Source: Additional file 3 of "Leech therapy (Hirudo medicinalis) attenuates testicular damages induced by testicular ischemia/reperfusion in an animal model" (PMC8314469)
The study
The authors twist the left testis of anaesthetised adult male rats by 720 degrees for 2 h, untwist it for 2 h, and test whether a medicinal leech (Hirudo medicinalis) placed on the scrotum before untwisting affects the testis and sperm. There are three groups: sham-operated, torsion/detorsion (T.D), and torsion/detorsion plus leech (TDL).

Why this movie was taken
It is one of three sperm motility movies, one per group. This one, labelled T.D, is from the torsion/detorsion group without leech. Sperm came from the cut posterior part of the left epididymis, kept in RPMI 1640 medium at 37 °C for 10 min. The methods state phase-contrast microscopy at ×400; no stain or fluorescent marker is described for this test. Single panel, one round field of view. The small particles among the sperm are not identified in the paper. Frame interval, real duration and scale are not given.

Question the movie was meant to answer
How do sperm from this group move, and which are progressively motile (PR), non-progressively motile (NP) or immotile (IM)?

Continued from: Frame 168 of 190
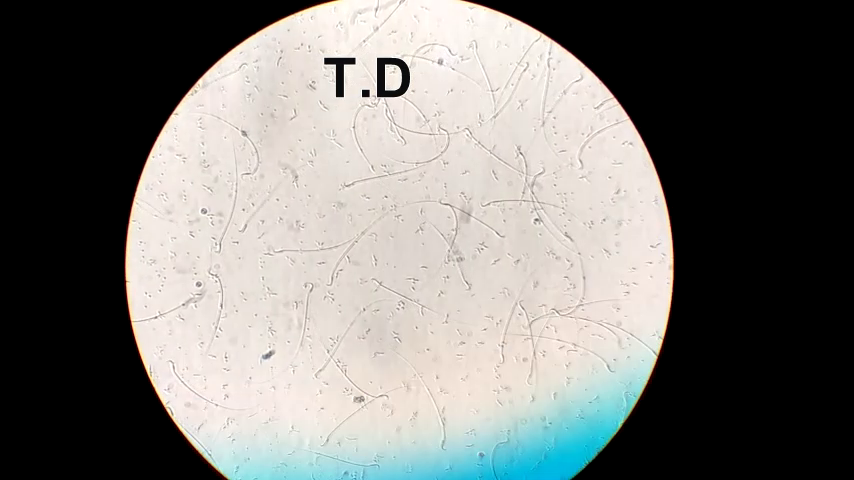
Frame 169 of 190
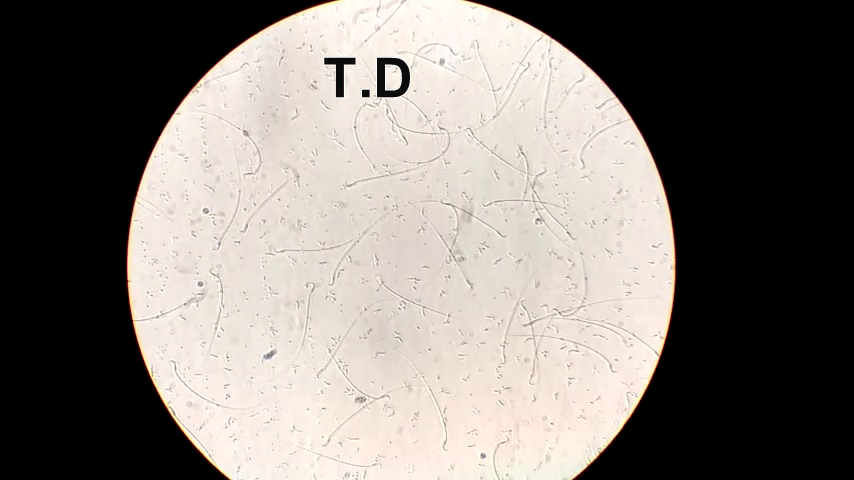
The active sperm bend and unbend in different directions over this step, without visible travel. In the lower-right tangle, one sperm straightens its down-curved front and its head now projects clear of the crossing tail, while its rear stays along the same line. The neighbouring heads keep their places among the particles, so this cell probably swung its own front, through a dynein-driven reverse bend or elastic recoil of the outer dense fibres. Its release also shows that overlapping a neighbour had not fixed the front in place.

The cell just below the centre, which had flattened, bows again, and the lower-headed sperm of the upper-left pair deepens its curve, so the cells are not sharing one response to flow.

The tint vanishes almost entirely without displacing cells, again favouring an optical origin. The slow bend at the lower left stays open across this change, as expected early in its cycle. Many other sperm barely change.

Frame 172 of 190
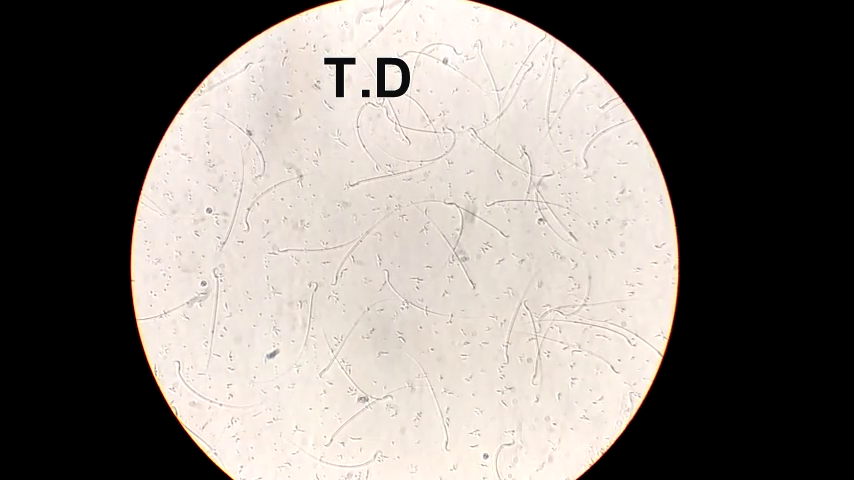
Neighbouring sperm bend in opposite senses without visible travel over these steps. The long sperm beside the upper-left pair bows its nearly straight front steadily over several steps, while the pair's lower-headed cell releases its bow and the upright sperm below straightens. The pair's upper-headed cell keeps its hook at first, then begins to open it in the last step. Flow would push such close cells together, so each axoneme is probably bending on its own dynein activity, with recoil of the outer dense fibres helping the releases.

In the lower-right tangle, the front that had just swung out curls back within one step and holds there. It therefore completes a bend cycle, with little net thrust. The sperm just below the centre steepens its front, and one at the bottom edge curls its head upward.

The cells and particles shift together by a small amount, so this is drift of the view rather than swimming. A smaller group of sperm keeps its shape and still looks immotile.

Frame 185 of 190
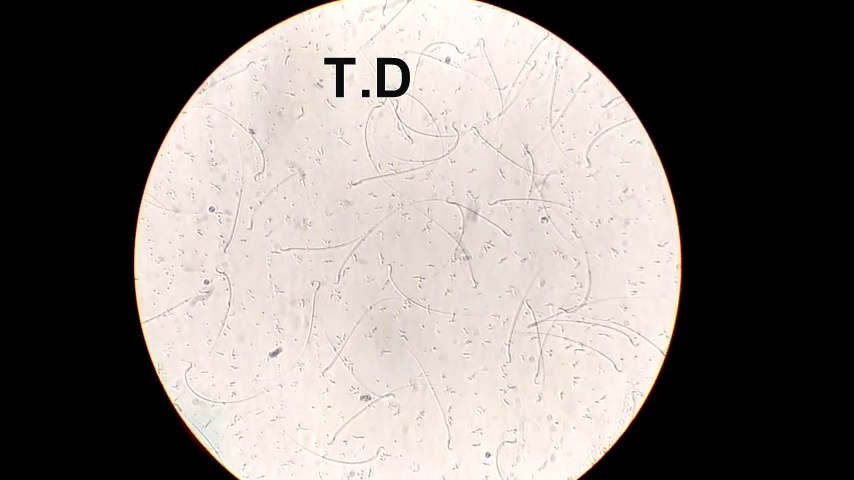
The active sperm cycle at clearly different tempos without travelling, so they remain non-progressive. The lower-left sperm winds its open front inward steadily across the whole interval, repeating the slow bending phase seen before its earlier releases. Meanwhile, the long sperm beside the upper-left pair straightens, bows, straightens and bows again. Such different tempos in one medium suggest that each axoneme sets its own dynein switching rate, perhaps according to its ATP, calcium or membrane state, none of which is measured here.

The upright sperm below the pair turns its nearly straight front into a sustained bow, with its head staying close to the same particles. In the lower-right tangle, one front opens, curls back and finally extends again, giving more reversals but no net thrust.

The tint returns only at the end, after the lower-left sperm had begun winding, so it did not trigger that bend. Several other sperm still look immotile.

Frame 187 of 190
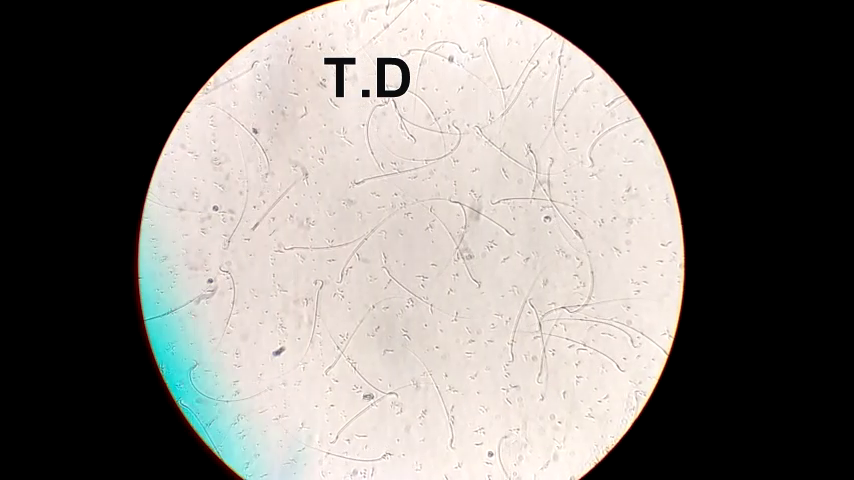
The active sperm reverse their bends without visible travel over these two steps. Toward the right, one front unfolds and its hooked head swings clear of the neighbouring tail, while a sperm just below the centre flattens its curved front; both changes are already under way in the first step. In the second step, the long sperm beside the upper-left pair releases its bow, as quickly as in its earlier cycles. Within the pair, the lower-headed cell instead bows as its partner's hook opens, again arguing against shared flow. Near the bottom edge, another upturned front lowers.

The lower-left sperm winds in only slightly and the upright cell above it stays bowed, so some bends persist while others release. Dynein evidently still switches, probably with elastic recoil aiding release, but net thrust is small.

The cells beneath the spreading tint keep their places, and those far outside it are the ones straightening, so it is not driving the response. Several others still look immotile.

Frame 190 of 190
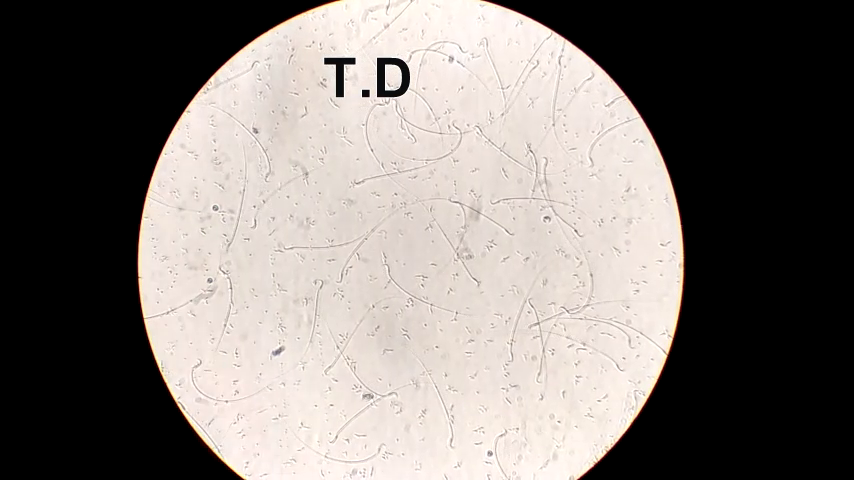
The active sperm keep reversing their bends to the end, and over the whole movie only a few gain ground, very slowly. Beside the upper-left pair, the long sperm bows again just after its release; the pair's lower-headed cell straightens, and the upright cell below eases its bow. The sperm just below the centre steepens its front, while a lower-right front extends past its neighbour's tail. The lower-left sperm curls in only slightly.

Compared with the start, the cell just below the centre has slid head-first by roughly four head lengths, its tail following over the same fixed particles. The cell beside the round particle near the top, the hooked cell toward the right and one at the bottom edge have also advanced by several head lengths. These are slow creepers; the other active cells are non-progressive and a further group looks immotile.

Dynein evidently still had usable ATP in the active cells. Poor progress therefore probably reflects low power, asymmetric strokes or adhesion to the glass rather than total energy loss. In another rat study, torsion and detorsion lowered sperm ATP and motility three days later (PMC6708217), but this field alone cannot link the poor progress to injury.

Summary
Rat sperm swim when dynein slides axonemal microtubules, using ATP from midpiece mitochondria and tail glycolysis; thrust requires the bend to travel along the tail. These stored epididymal sperm keep intact hooked heads and long tails, and more than half of them bend from the first frames, but little travel results. Each active cell keeps its own tempo, from about 4–6 frames per cycle in several central and lower cells to about 12 at the left edge and 44–53 in the lower-left sperm, and neighbours often bend in opposite senses, which argues against flow. The lower-left sperm winds in slowly and springs open within a few frames, near frames 17, 61, 107 and 160, with its curve shifting tailward afterwards. A few cells slide slowly head-first throughout. Active cells therefore had usable ATP, but low power, asymmetric strokes or adhesion to glass probably limits travel. Cell movements and field drift run on smoothly through the tint changes, so the recording shows no sign of a long skip there, and the tint is probably optical. Real times are unavailable.

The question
The movie answers partly. Roughly 25 sperm bend and somewhat fewer than twenty keep one shape from frame 1 to 190 and look immotile (IM). Most active cells, including the lower-left sperm, the upper-left pair and the long sperm beside it, the upright cell and most lower-right cells, stay in place and are non-progressive (NP); frames 42–136 show their bending best. The left-edge cell also bends, but its head is probably outside the field. No sperm swims rapidly. At least four creep forward by three to four head lengths over the movie: one just below the centre, one beside the round particle near the top, the hooked cell toward the right, and one entering from the bottom edge. Whether these count as slowly progressive (PR) or NP depends on a speed that cannot be calculated. In the sham and leech movies, most sperm sweep widely and many change place over comparable numbers of frames, so motility looks poorer here; but there is one field per group, and matching frame timing is not stated. Percentages and the size of any torsion effect cannot be judged.

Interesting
1. The lower-left sperm repeats a strongly uneven cycle: about 40–50 frames of winding, then release within roughly 3–5. Dynein may build one bend slowly until a threshold, with a reverse stroke or recoil of the outer dense fibres opening it; low ATP might slow the build-up. The pattern is clear over four releases, the cause speculative. Test with high-speed imaging and ATP addition to demembranated sperm.

2. Tempos differ roughly tenfold between cells in the same medium, so shared conditions alone cannot set the beat; individual ATP, calcium or membrane state might. The fastest cycles are close to the frame rate and may be undersampled. Confidence in the spread is good, in the fastest values low. Test with faster imaging and single-cell ATP or calcium indicators.

3. Several cells creep while beating, and their tails slide over fixed particles, so this is forward movement rather than a held bend. In mouse sperm, attachments to the chamber usually involve the head (PMC4354980); here several heads swing or slide freely, so head tethering cannot explain every slow cell, although drag on the glass remains possible. Confidence in the creep is high, in its cause low. Test in deeper, non-adhesive chambers with calibrated tracking.

